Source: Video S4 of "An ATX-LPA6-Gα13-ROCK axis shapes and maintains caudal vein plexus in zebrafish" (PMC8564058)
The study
The authors use zebrafish mutants and drugs to test what ATX, an enzyme that makes the lipid LPA, and its receptors do in the caudal vein plexus, a network of veins in the embryonic tail.

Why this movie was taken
It is the untreated wild-type (atxb+/+) reference, to be compared with a matching movie of an atxb mutant. The living, agarose-embedded embryo is Tg(fli1:EGFP): EGFP is made in endothelial cells, so bright signal (shown in white) marks vessel walls, and dark areas enclosed by it are lumens or unlabelled space. The view is a confocal cross-section through the caudal vessels (caudal aorta and caudal vein region). One panel; imaged from 26 hours post fertilization, every 20 min for 4 h. There is no clock or scale bar. It is unsure whether one position is shown throughout or several body segments (somites) in turn, with time restarting.

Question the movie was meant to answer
How do the walls and lumens of the caudal vessels look in cross-section over time in a wild-type embryo, and what, if anything, changes?

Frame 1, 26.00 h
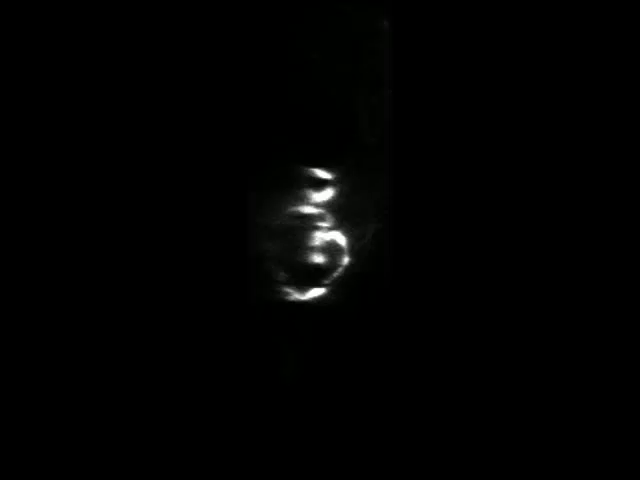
The caudal vessels of the zebrafish tail are a dorsal aorta carrying blood tailward and a ventral vein returning it, each lined by a single layer of endothelial cells that Tg(fli1:EGFP) labels. In other work, circulation begins at about this age, and from roughly 24 hours endothelial cells sprout ventrally from the vein (PMC7518251), driven largely by BMP, then join and lumenize into the caudal vein plexus. ATX makes LPA outside cells, and LPA receptors can alter endothelial contractility, junctions and migration. This wild-type embryo provides the baseline for asking whether vessel walls and lumens need that signal.

At 26 h, the endothelium already encloses open space. Assuming dorsal is up, the largest cavity is probably the caudal vein, with a thick roof, a thin curved wall on one side and a thick floor; the thick parts may be cell bodies, nuclear regions or clustered cells, and the thin part a stretched cell. The opposite wall is barely detectable. Since the probable aorta also lacks a visible wall on that side, it is more likely poorly imaged than absent. Smaller dark gaps lie between the dorsal endothelial profiles, and one of them is probably the aorta. An EGFP-positive body within the large cavity could be an endothelial strut, an infolded wall or a fli1-positive blood-lineage cell; one section cannot tell which.

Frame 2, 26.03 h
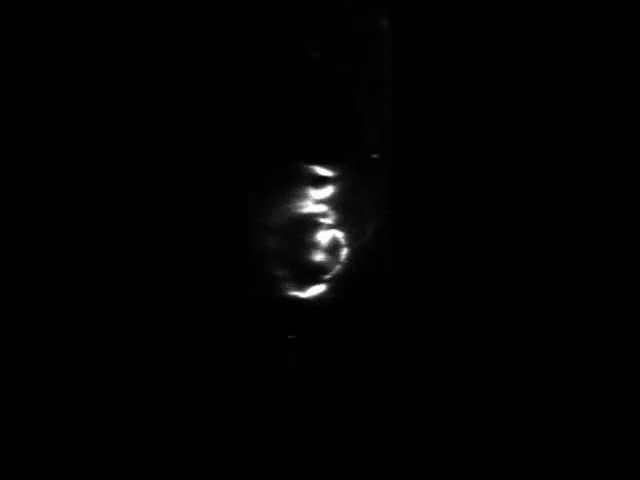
The venous endothelium keeps its basic layout: roof, curved side wall and floor still bound the large cavity, and the gap between the two most dorsal profiles, probably the aorta, stays open. The differences are local. The roof now bulges into the cavity toward the EGFP-positive body, and together with the side wall they partly enclose a small pocket. The body sits in nearly the same place, which makes a freely circulating blood cell less likely and favours a strut, a fold or an attached cell. Between aorta and vein, one endothelial profile is thicker and nearly meets the profile above it, while the gap beneath it has narrowed.

Endothelial cells could produce this by changing shape or shifting along the wall. The labelled step of about two minutes is far shorter than the stated 20-minute interval, so it probably understates the real gap between the two images. A slightly different section could also explain the differences, so lumen remodelling cannot yet be claimed.

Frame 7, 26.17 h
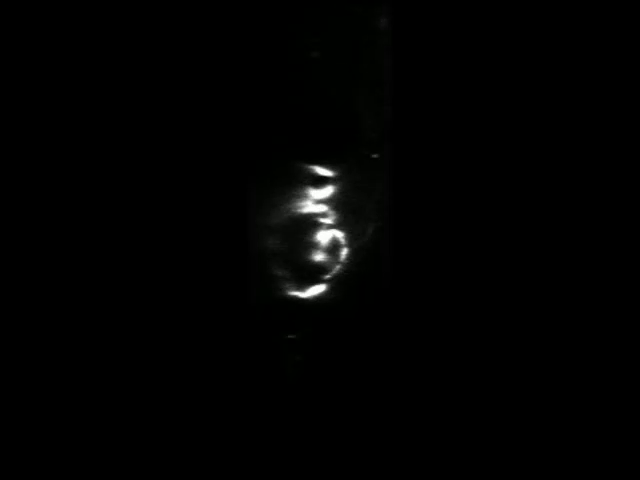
The caudal vessels give no new information here: the roof still bulges into the probable vein, the EGFP-positive body still lies below it, and the dorsal gap that is probably the aorta stays open. Even the soft edges of each endothelial profile are repeated. Living endothelium would be expected to vary slightly between separate scans, so this is one acquired image held over several movie frames. The interval therefore says nothing about how stable the wall or lumen is, and the body's stillness here is no further evidence that it is attached.

Held images also mean that the labels do not give the true gap between scans. The preceding change could span a full sampling step, long enough for endothelial cells to bulge or shift along the wall. A different section remains possible, so that change is still only a candidate for wild-type remodelling.

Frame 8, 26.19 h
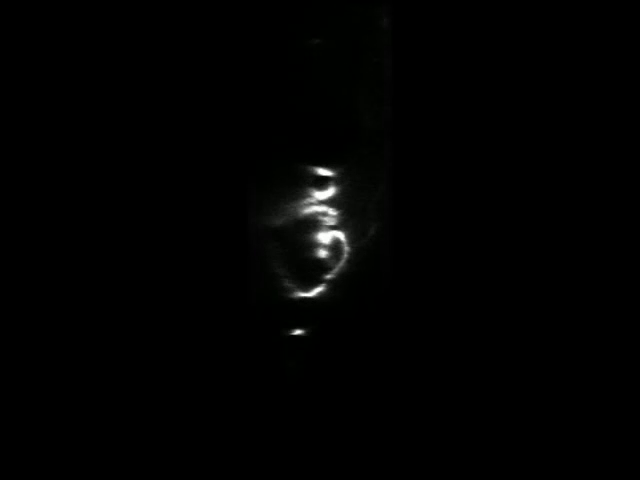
The venous endothelium keeps its large lumen while the cells lining it become more evenly spread in this section. The thick patch on the curved side wall is gone, leaving a thin, continuous lining, and the floor is slimmer. Cell bodies or nuclei have probably shifted along the wall or out of the section; stretching by blood pressure is possible but untested. Because roof and floor stay about equally far apart, this is not evidence that the vein widened.

The EGFP-positive body is smaller but still lies under the bulging roof, now with a faint link to it. Its persistence in a new image favours an attached cell, strut or fold over a passing blood cell. Dorsally, the probable aortic lumen stays open, while the endothelium between aorta and vein has thinned into an arch.

Ventral to the vein, a previously faint EGFP-positive profile is much brighter. It could be part of a ventral sprout or a separate fli1-positive cell entering the section; no connection to the floor is visible. A small shift of section could explain several of these changes.

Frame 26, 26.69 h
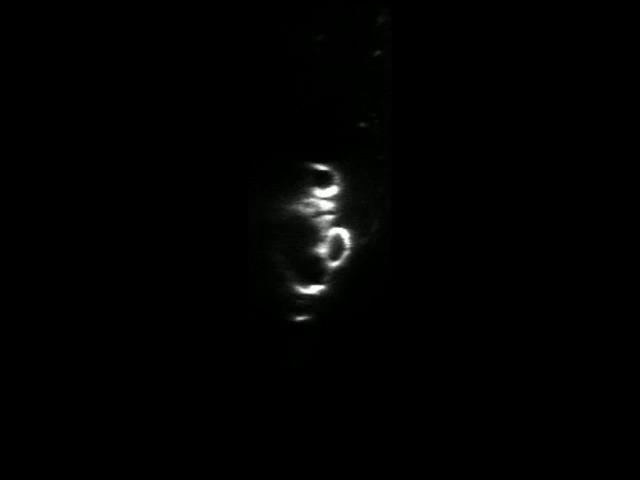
The venous endothelium now closes off a small side lumen beside the main vein cavity. First the EGFP-positive body became continuous with the roof as a partition hanging into the vein; then the roof thickened over the pocket. Now the partition and outer wall meet below, completing a ring. This stepwise sequence favours endothelial cells extending and joining, and makes a blood-lineage cell an unlikely explanation for the body. In other work, caudal vein channels can be split by endothelial pillars (intussusception), but these are reported mainly from about 30 h (PMC6026200), so at this age an intraluminal fold is more plausible than a finished pillar. A side branch drifting into the section would look similar, and one plane cannot show whether the ring carries flow.

The lateral wall below the ring has become very faint, perhaps because its cells were drawn into the ring or stretched thin. The main lumen remains open. The probable aorta gains a visible side wall, while the ventral EGFP-positive profile faded and returned nearer the floor, so steady sprout growth is not supported.

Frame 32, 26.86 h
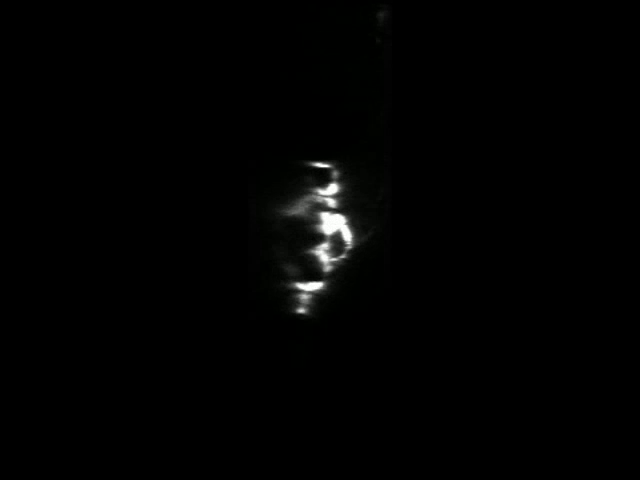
The venous endothelium keeps its side lumen open while the cells around it redistribute. EGFP-positive material now forms a broad mass above the ring, reaching up to just below the endothelium under the aorta but still separated from it by a narrow dark gap, while the ring's lower outer wall has thinned. Probably cell bodies or nuclei have gathered dorsally, leaving stretched cytoplasm below. The partition has thickened at its lower end and sends a spur toward the vein floor without reaching it. This could be a growing pillar or fold, or simply part of the main vein's side wall. The upper partition is only a faint thread, so my earlier statement that the side lumen was closed off was too firm.

Ventrally, patchy EGFP now links the floor to the formerly separate profile, which better supports a ventral sprout, although its growth is unproven. The probable aorta stays open. These differences appear in one sampling step, and the faint dorsal spots vanish simultaneously, so a shifted section remains possible.

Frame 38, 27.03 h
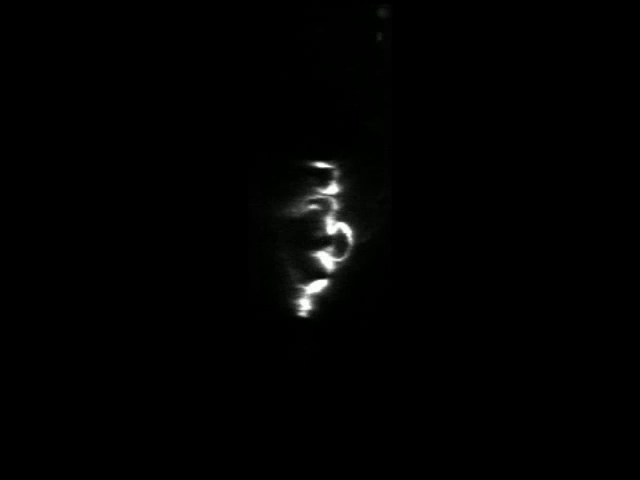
The venous endothelium now leaves the side lumen open to the main vein: the thread that linked the upper and lower partition is no longer visible, and the ring has become a C-shaped pocket with thick lips and a thin, smooth outer wall. The two spaces probably communicate here, which weakens my earlier reading of a lumen being split off by joining cells. A side branch or outpocketing with a changing mouth fits at least as well, as does a partition with gaps.

The dorsal EGFP-positive mass has slimmed to a stalk reaching the arch under the aorta, while the lower lip has thickened and the floor tilts up toward it, nearly closing the main vein's side wall. Endothelial cell bodies have probably shifted along the wall. Ventrally, the profile is brighter, broader and continuous with the floor, strengthening the case for a sprout, though it is barely longer. The aortic outline is stable, but the faint dorsal spots are clearer again, so a shifted section could contribute.

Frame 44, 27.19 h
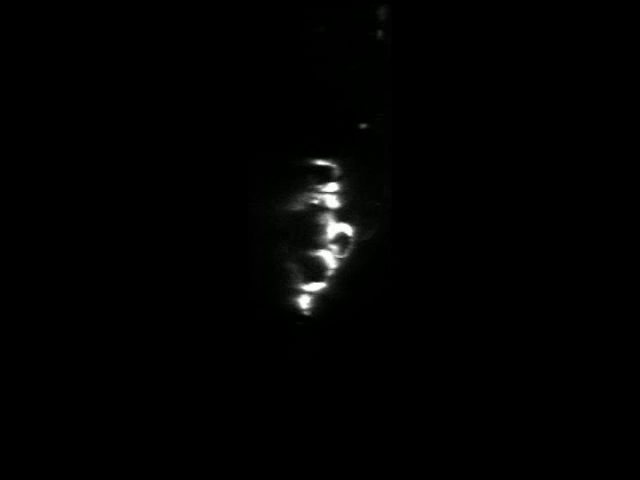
The venous endothelium narrows the mouth of the side pocket again, its lips drawing closer and its roof thickening into a cap while the outer wall becomes faint and the pocket shortens. The mouth has narrowed, opened and narrowed again, which fits a flexible fold or a shifting section better than progressive splitting. Cell bodies have probably moved into the roof, leaving stretched cytoplasm around the outside.

Below it, the lower lip has bent into an arch over the vein floor, with a short extension toward the now flatter floor. Together with a faint opposite wall, these outline a possible ventral channel, though its sides are incomplete and its connection to the main cavity is unclear.

Under the aorta, the thin arch now carries a thick endothelial profile and its link to the pocket's stalk is lost. The ventral profile is again separated from the floor by a narrow gap, weakening my case for a continuous sprout. A faint spot far dorsal to the aorta reappears where one lay at 26.69 h, which suggests nearly the same body region, with at most a small shift of section. The probable aorta stays open, and its clear lumen is now more than half as tall again as at 26 h.

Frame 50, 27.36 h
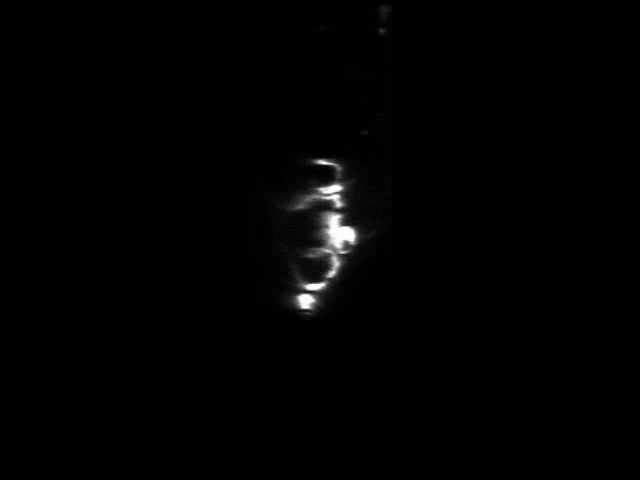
The venous endothelium now outlines the ventral channel as an almost complete, rounded ring. Its thick lower-lip arch has thinned into a roof reaching farther across the vein, a continuous side wall now runs down to the floor, and the opposite wall is faintly traceable. Endothelial cells have probably flattened and spread around this space, making a separate venous channel more convincing. Whether it is sealed from the larger cavity above, or carries flow, remains unknown.

The neighbouring side pocket has meanwhile shrunk to a small gap under a broad EGFP-positive mass, so it did not develop into a lasting side lumen in this section. Its roof cell may have rounded or bulged inward, or several cells may have gathered there; a section through the pocket's end would look similar.

Under the aorta, the thick endothelial profile has thinned again, while the probable aortic lumen stays open. The ventral profile remains separate from the floor, adding no evidence of sprout growth. Fading of the far-dorsal spot keeps a section shift possible.

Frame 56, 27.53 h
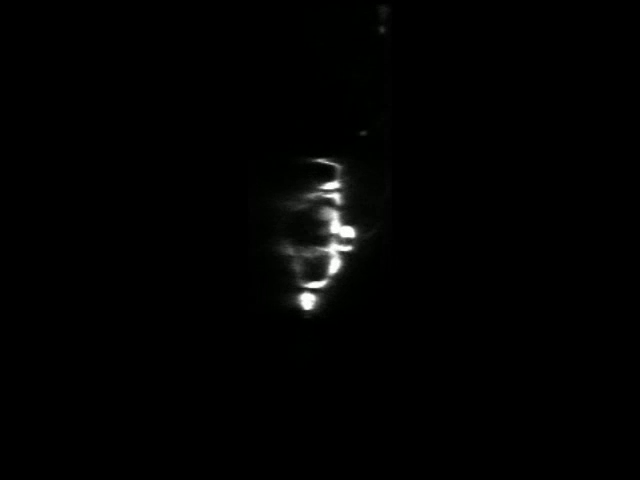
The venous endothelium now divides the ventral channel from the larger cavity above with a partition spanning most of the vein. The channel's rounded roof has flattened and reaches a patchy opposite wall, while its near side wall has thickened. Endothelial cells probably spread across the lumen or aligned along an existing fold, giving the strongest evidence so far for two stacked venous channels. The channel is no taller, so it has become better bounded rather than inflated. Openings outside this section and flow remain untested.

The EGFP-positive mass beside the upper cavity has resolved into a slimmer wall and a rounded outer profile, perhaps a cell body that was previously clustered with others. Below it, the side pocket persists as a slit over a thick lateral shelf, so my statement that it did not last was premature; its outer wall is not visible.

The probable aorta keeps its shape, and the ventral profile remains separate from the floor. All this appears in one sampling step, so a shifted section could contribute.

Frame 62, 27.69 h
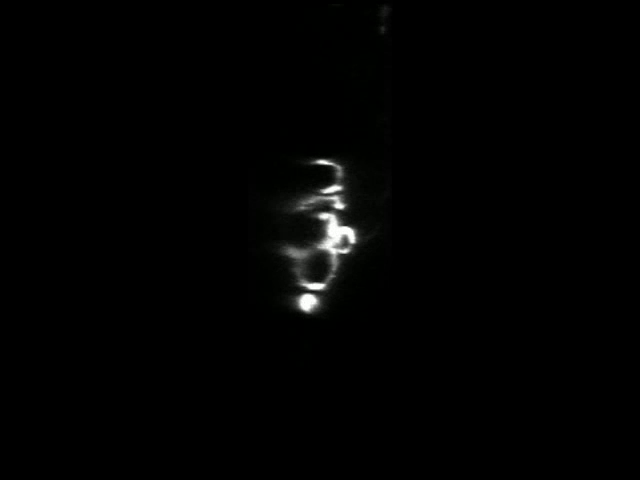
The venous endothelium reopens the side pocket as a small, nearly complete ring, now separated from both larger venous spaces by a thick wall. The rounded outer profile has become a hooked roof and outer wall curving down to the lateral shelf, so it was probably pocket lining rather than a separate cell body, as I suggested. On the inner side, EGFP-positive material fills the former slit. Endothelial cells probably spread around an existing space, and the pocket's repeated narrowing and reopening again favours a flexible side branch or fold over one-way splitting.

The ventral channel stays open and looks rounder as its near side wall loses its thick patch; a cell body may have moved toward the junction above. Its roof is fainter midway across, weakening my case for a complete partition between stacked channels.

The probable aorta stays open, and the ventral profile is rounder but still detached, giving no sign of sprout extension. The far-dorsal spot disappears in the same step, so a shifted section remains possible.

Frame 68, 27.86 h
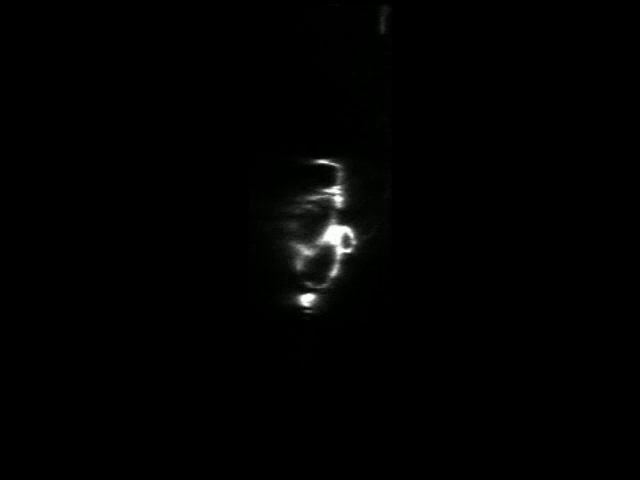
The venous endothelium now gathers into a broad wedge between the two venous spaces, while the upper cavity loses its thick roof and inner side wall. Only a faint strand runs from the wedge to the endothelium under the aorta. Cell bodies have probably moved down toward the junction, leaving thin cytoplasm above, so the upper space may now reach the aortic arch of endothelium rather than ending at its own roof.

The side pocket's outer wall is now continuous, making a closed ring in this section, although its earlier opening and closing argues against calling it permanently separated.

The ventral channel keeps about the same height, so its thinner floor reflects a lost thick patch, not inflation. Its near wall thickens lower down, and a clearer opposite shoulder nearly meets the wedge, modestly restoring the case for a partition, though the opposite wall has a gap near the floor.

The ventral profile is smaller and still detached, and the probable aorta stays open. So many simultaneous changes could also reflect a shifted section.

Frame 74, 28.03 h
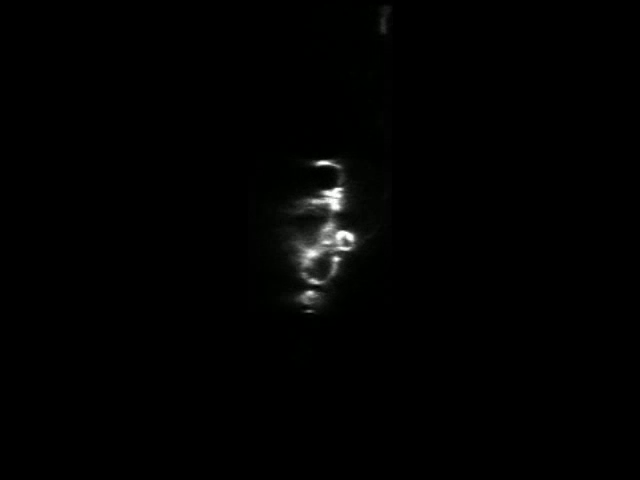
The venous endothelium now rings the ventral channel more completely. The broad wedge above it has broken into a dimmer, patchy mass, leaving thin strands that run from the side pocket to the opposite shoulder as a roof. A bulky cell or cluster has probably flattened, or left this section. Dimming is not general, because the endothelium under the aorta is thicker. The opposite wall now reaches a brighter floor, closing its earlier gap, but the near wall has lost its join to the side pocket, leaving a small break. The channel is slightly shorter, so better bounding again comes without inflation.

The side pocket remains a ring, smaller and thick-capped. It persists even as the wedge fades, supporting a distinct side branch or outpocketing.

The ventral profile is dimmer with a darker centre, possibly a small lumen in a sprout or simply a different cut through the cell; it remains detached from the floor. The probable aorta stays open, though its side wall is fainter. Again one sampling step contains everything, so a section shift could contribute.

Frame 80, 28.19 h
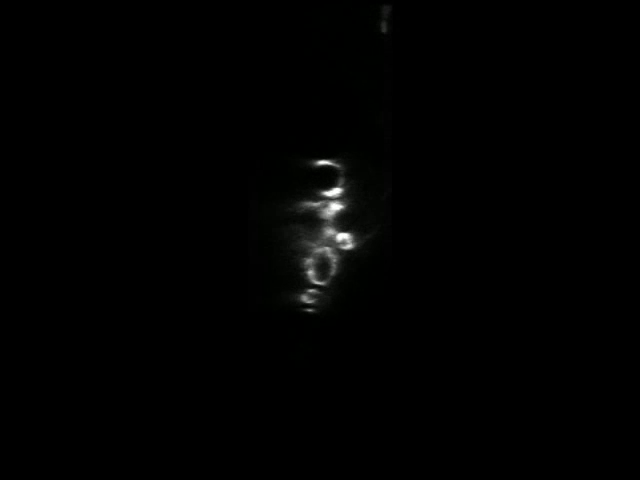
The venous endothelium now encloses the ventral channel as a complete, upright oval with its own roof, detached from the side pocket. The bright shoulder and the strands that formed a shared roof have gone, and the lumen is taller but narrower within a broader, softer wall. Endothelial cells have probably spread evenly and joined around the space, rather than pressure inflating it; an oblique cut could also broaden the wall. This favours a discrete venous tube over my earlier picture of two channels sharing a partition. The space above, now with only a faint patch of the former wedge, may be partly unlabelled tissue rather than lumen.

The side pocket persists as a ring with a smaller lumen. Under the aorta, endothelium extends ventrally and separates more clearly from the aortic floor, while the probable aorta stays open. The ventral profile has a clearer dark centre but an open side, modestly supporting a small lumen without sprout extension. So abrupt a rearrangement could still be a neighbouring section.

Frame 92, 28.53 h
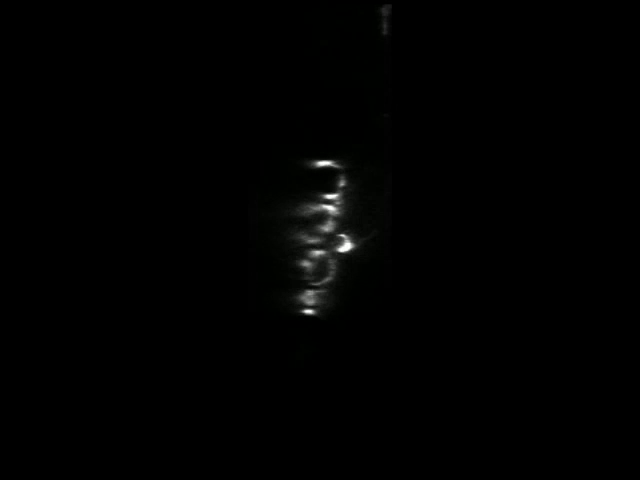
The venous endothelium opens the side pocket toward the midline in two steps. The ring first collapses into a thick lower mass under a small cap, then reappears as a C with no visible inner wall. Endothelial cells have probably bunched up and then spread along the outer wall. This renewed opening again fits a flexible side branch or outpocketing, not a sealed lumen.

The ventral channel loses its even lining. Its roof first thickens as the near wall thins, then roof and opposite wall become separate patches, although the near wall and thin floor still outline the space. My discrete closed tube was therefore not a lasting arrangement in this section; the lumen is slightly shorter, with no sign of inflation.

The ventral profile has filled in, weakening the case for a small lumen there, while a separate spot below it brightens without showing outward growth. The probable aorta has meanwhile enlarged gradually, and its clear lumen is now about twice as tall as at 26 h. Its roof and floor have moved apart and become thinner, so its endothelial cells have probably spread around a growing lumen; its side wall carries a thicker patch. Sectional drift could explain much of the venous change.

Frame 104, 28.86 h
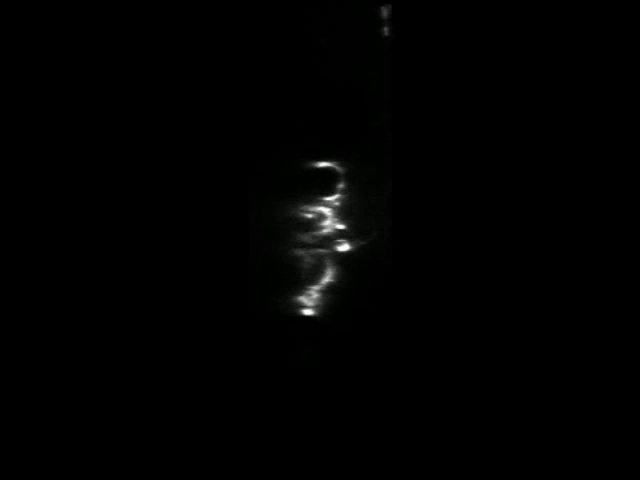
The venous endothelium first closes around the ventral channel, then opens it toward the ventral profile. Its separate roof and opposite-wall patches initially join as a sloping shoulder while the near wall thickens. Next, the shoulder gives way to a thin, flat strand, the curved floor disappears, and the near wall runs obliquely into the ventral profile, which now contains small dark gaps. Endothelial cells may be extending ventrally and connecting vein to sprout, as in plexus formation. This revives the sprout interpretation, but the profile's ventral tip has not advanced, and open lumen continuity is not shown.

The side pocket narrows to a slit between a thin cap and a rounded mass, while endothelium under the aorta gathers into a branched C. The probable aorta stays open with a smoother wall.

New images appear about every ten labelled minutes rather than twenty, so the true pace of wall change is uncertain. However, no vessel has appeared running dorsally from the aorta between somites, and the aorta has changed gradually. Both argue against large jumps along the body; a small drift of section could still produce individual wall changes.

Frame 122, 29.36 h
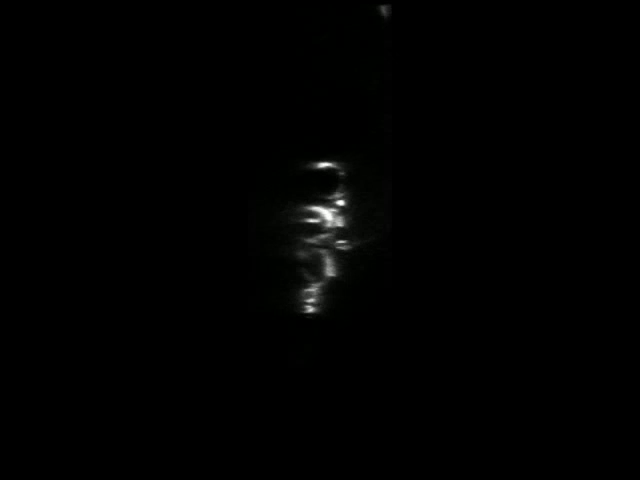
The venous endothelium reopens the side pocket where the rounded mass sat. The mass is first replaced by a small ring under the same cap, then by a C opening toward the midline, and finally by two parallel walls. The mass was therefore probably pocket lining bunched up or cut tangentially, and its recurrent opening still fits a flexible side branch.

The ventral channel regains a faint opposite wall that meets the near wall below, so last note's opening toward the ventral profile did not persist in this section. The near wall then straightens and shortens, while the opposite side stays patchy. Ventrally, the profile becomes a stack of EGFP-positive patches separated by dark gaps, below the channel. This could be a sprout with several cells or small lumens, but its tip has not advanced.

Beneath the aorta, the branched C breaks apart and a thick arch returns, with a compact endothelial profile persisting above it. The probable aorta stays open while its side wall and floor fade. Section drift remains a strong alternative.

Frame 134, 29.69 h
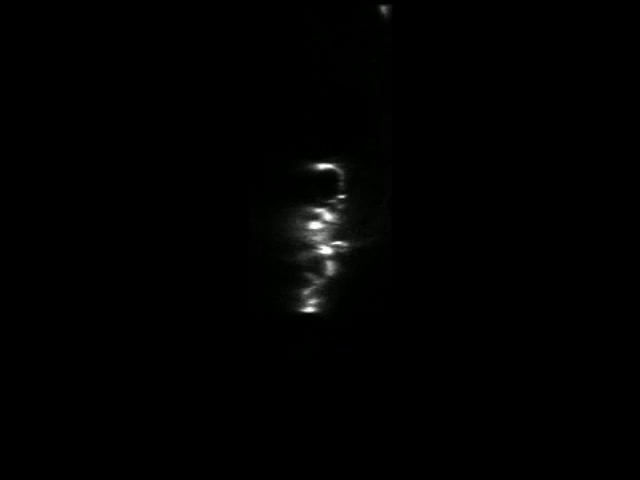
The venous endothelium concentrates into compact bodies between the aorta and the ventral channel, while the channel's lining breaks up. The thick arch under the aorta first slims above a new rounded body. That body then appears closer to the midline as diffuse EGFP spreads through the upper venous space, and a second body appears on the channel's roof, at the side pocket's mouth. These are probably endothelial cell bodies bunching up or entering the section. The diffuse signal suggests a wall cut face-on, so the upper space is not clearly open lumen here.

The channel's near wall first curves to meet the floor, then becomes a short, isolated segment. Its floor slopes into the ventral profile, whose two bright spots become a patchy chain above one bright base. Vein and sprout may connect here, but the ventral tip still has not advanced.

The probable aorta stays open with a more continuous side wall, while the compact profile at its floor thins. Two abrupt rearrangements around this steadier aorta fit a more irregular venous bed, but neighbouring sections could also produce them.

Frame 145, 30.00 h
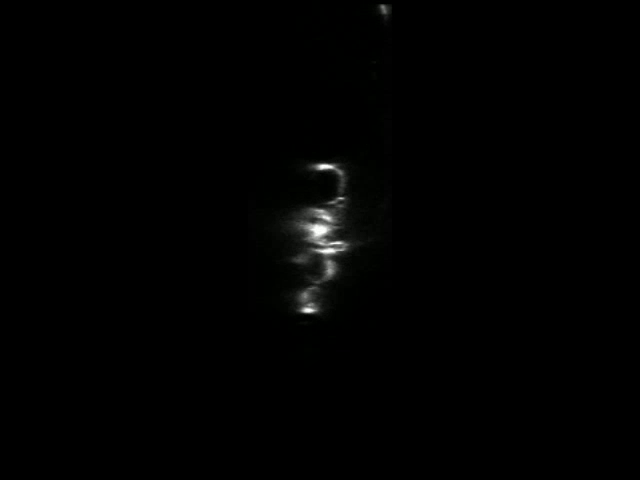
The venous endothelium re-forms walls around its smaller spaces in a single rearrangement; the remaining frames repeat one image, so they do not show that the new layout lasts. The body on the ventral channel's roof becomes a flat bar, the lower wall of a slit-like side pocket that is closed laterally and open toward the midline. That body was therefore probably pocket or channel lining, bunched up or cut face-on. The channel's near wall lengthens and curves into the floor, while its opposite side is only a diffuse patch.

Above, the arch under the aorta dims into two strands and the neighbouring body broadens, so endothelial cells probably gathered there, leaving little clear lumen. Ventrally, the patchy chain becomes a partial loop around a dim centre, possibly a small sprout lumen, but its tip has not advanced.

The probable aorta gains a continuous side wall meeting its floor. Since 26 h its clear lumen has become at least twice as tall, and its visible side wall has moved outward. The vein has gone from one broad cavity to smaller, irregular spaces, while its individual walls repeatedly opened and closed and the ventral endothelium did not extend. The aorta's gradual enlargement fits real growth near one body position better than different somites, although small shifts of section could explain many venous changes.

